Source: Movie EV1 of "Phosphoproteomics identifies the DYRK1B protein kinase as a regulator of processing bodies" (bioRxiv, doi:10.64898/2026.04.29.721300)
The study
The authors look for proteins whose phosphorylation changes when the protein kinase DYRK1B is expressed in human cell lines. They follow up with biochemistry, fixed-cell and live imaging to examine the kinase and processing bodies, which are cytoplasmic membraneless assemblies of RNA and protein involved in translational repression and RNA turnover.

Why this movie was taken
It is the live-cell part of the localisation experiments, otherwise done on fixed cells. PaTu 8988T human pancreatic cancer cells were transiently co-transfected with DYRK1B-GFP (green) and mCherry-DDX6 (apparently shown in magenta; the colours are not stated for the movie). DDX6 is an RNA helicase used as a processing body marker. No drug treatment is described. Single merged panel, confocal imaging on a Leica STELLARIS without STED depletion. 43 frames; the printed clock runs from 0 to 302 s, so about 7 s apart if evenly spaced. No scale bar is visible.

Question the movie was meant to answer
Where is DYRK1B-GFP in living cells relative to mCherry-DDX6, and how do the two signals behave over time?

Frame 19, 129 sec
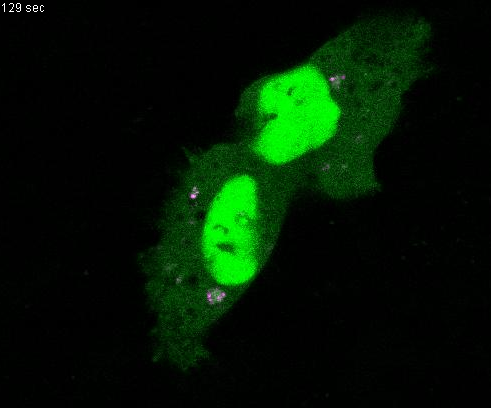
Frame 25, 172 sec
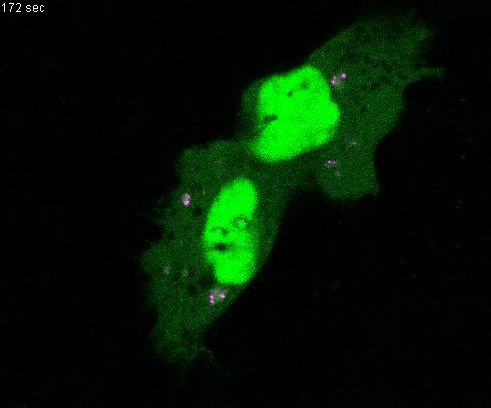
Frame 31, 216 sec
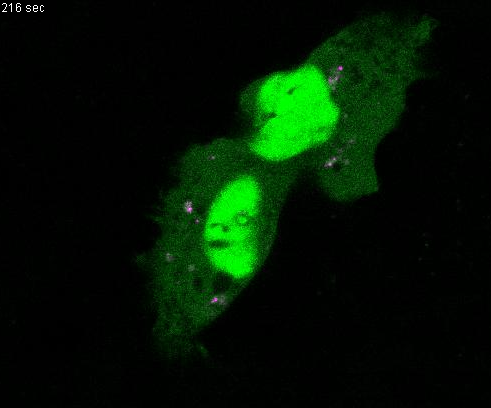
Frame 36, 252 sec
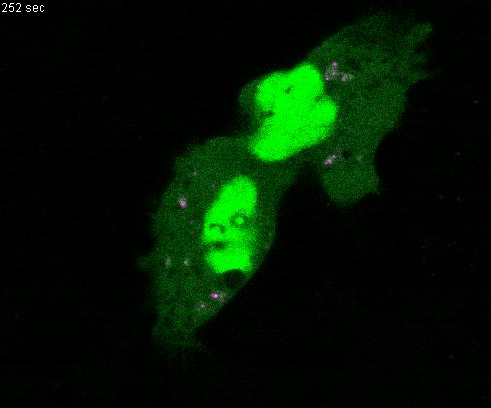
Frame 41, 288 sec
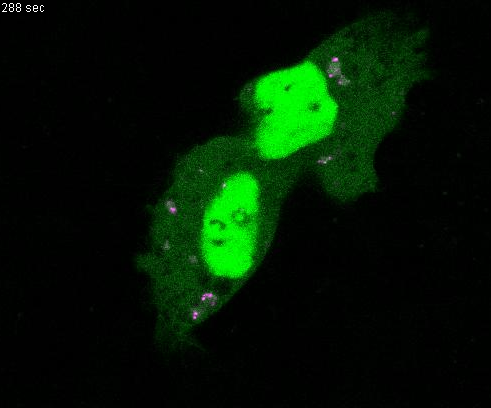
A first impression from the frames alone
DDX6-bright spots decorate the rim of a larger, paler body carrying both DYRK1B and DDX6, possibly processing bodies docked on a stress-granule-like assembly. Seen: a broad pale patch with both signals has several small DDX6-bright spots at its border. At frames 20-23 the patch is roughly a third of the nuclear width. The arrangement recurs in the other cell at frames 34-43, and as an arc then ring of spots below the lower nucleus from frame 38. Known: processing bodies are usually small and can dock on stress granules, DDX6 can also enter stress granules, and the related kinase DYRK3 is linked to stress granule condensation and dissolution. Inference: the pale material may be a second condensate holding the kinase, with true processing bodies docked on it. Scoring all overlap as processing bodies would then misassign the kinase. DDX6-rich subdomains within one large body, or small bodies around a vesicle, remain alternatives.

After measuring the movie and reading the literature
Kinase fills larger bodies that carry RNA-granule spots
In both cells of one live movie, the kinase DYRK1B is found not only in small spots rich in the processing body protein DDX6 but also in larger, paler bodies touching those spots that hold relatively more kinase, so overlap with DDX6 probably marks two kinds of material; what the paler one is was not tested.

What cannot be decided comes first: the movie has no stress granule, second processing body, p62 or lysosome marker and no single-colour control. What the pale bodies are, and why they form, is untested. The first reader's rim claim also did not survive: against random placement inside the real outline, spots were not enriched at the edge in any of three segments.

Processing bodies are small droplets of silenced RNA and protein; stress granules are larger, usually need stress, and can have processing bodies docked on them. The movie uses DDX6 as its only processing body marker. In 2 of 2 cells, DDX6-bright spots belong to larger pale bodies holding both proteins. The lower one is about 20 pixels across, over a third of its nucleus's width; kinase signal forms a plateau about twice the cytoplasm while DDX6 dips between peaks.

The strongest evidence is composition. Pale zones hold more kinase per DDX6 than the spots in 33 of 34 frames, and exceed a one-composition simulation in 31 of 34. These are repeated views of two clusters, and a strong display gamma (0.5) would shrink the median effect from roughly 1.4-1.7 to 1.13. Small pale bodies without bright spots occur in 1 of 2 cells, probably two bodies; their ratio is 0.77-1.02 against 0.26-0.52 for eight low-ratio puncta tracks, with one intermediate track and one pale fragment that dropped to 0.47.

In the upper cell one spot stays near one body's edge for 12 frames; over frames 33-43 it keeps 10.3 +/- 0.5 pixels from the body, moving together in y but not clearly in x, without drift correction. The late ring in the lower cell may surround a vesicle.

Stress-granule-like or hybrid material is my leading guess at 35%. It resembles hybrid granules after UBAP2L overexpression (PMC11248227) and processing bodies on stress granules (PMC10978804), but those cells were stressed. A p62 droplet is a serious rival: DYRK1B expression increases p62 phosphorylation (Fig 2D), and p62 can nucleate enlarged DDX6 bodies (PMC11346524).

The paper reports only puncta consistent with processing bodies. Its fixed-cell panels show small single spots and no pale body, so the structure may be peculiar to this co-overexpression. Fig 1E ranks 'cytoplasmic stress granule' above 'P-body' without follow-up I found.

Conclusion: a second DYRK1B-containing material is likely (65%) in these two cells; its identity and any kinase role remain open.

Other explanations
(a) p62/SQSTM1-type droplet or aggresome-like body, about 25%. For: p62 droplets can become enlarged DDX6-positive bodies without stress granule markers (PMC11346524), and DYRK1B expression increases p62 phosphorylation at T269/S272 (Fig 2D and text). Against: in that work the droplets entirely colocalise with processing body markers rather than bearing distinct spots.
(b) One enlarged processing body, or overexpression condensate, with DDX6-rich subdomains, about 25%. For: both proteins overexpressed, co-immunoprecipitate, and spots are not shown to be at the rim. Against: spot-free pale bodies of similar ratio.
(c) Lysosome, transfection deposit or autofluorescence in both channels, about 10%. For: grey, near-fixed channel ratio, spot-free bodies in one cell only, no single-colour control. Against: dots outside the bright cells are weaker (M at most 19, G at most 30).
(d) Blur or display nonlinearity, about 5%. Against: simulation and the blur prediction of green 26/20 versus observed 38/34. For: gamma 0.5 nearly removes the effect.
(e) Small bodies around a vesicle: possible for the late lower ring only.
Probabilities of stress-granule-like (35%), (a)-(d) sum to 100%.

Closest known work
Nearest opened: PMC11248227 (passages): UBAP2L overexpression with arsenite makes hybrid granules in which processing-body-like foci surround or sit inside a large granule. Same: spots in and on a larger body. Differs: stress and markers there; no DYRK1B.
PMC10978804 (opened, passages): small processing-body-like assemblies line stress granules; loss of DDX6, 4E-T or DCP1A increases docking. Arsenite-stressed cells, no DYRK1B.
PMC11346524 (opened, passages): p62-dependent enlarged processing bodies, a rival identity.
PMC13615683 (opened, passages): published version of the source; movie not described this way.
Abstract only: PMC8097338, inactive DYRK3 partitions into stress granules; PMC2848848, yeast DDX6 orthologue Dhh1 in stress granules.
What is left as new: only that DYRK1B-GFP is seen in a larger DDX6-poorer assembly next to DDX6-rich spots. One search for DYRK1B with stress granules found no such report.

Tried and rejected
Rim decoration as a general rule: not supported, narrowed to one spot on one body. Faulty rim null in a check discarded and redone. Rim test on a magenta mask uninformative. Blur and selection bias rejected by a one-composition simulation; display gamma only partly excluded. Clean two-class split of small bodies softened: one track intermediate and one pale fragment fell to 0.47. Autofluorescence judged only from dots outside the bright cells. Repeated frames and bleaching not found. First crops cut the lower body off and were redone. Searches for transfection-induced granules and processing body substructure gave nothing closer.

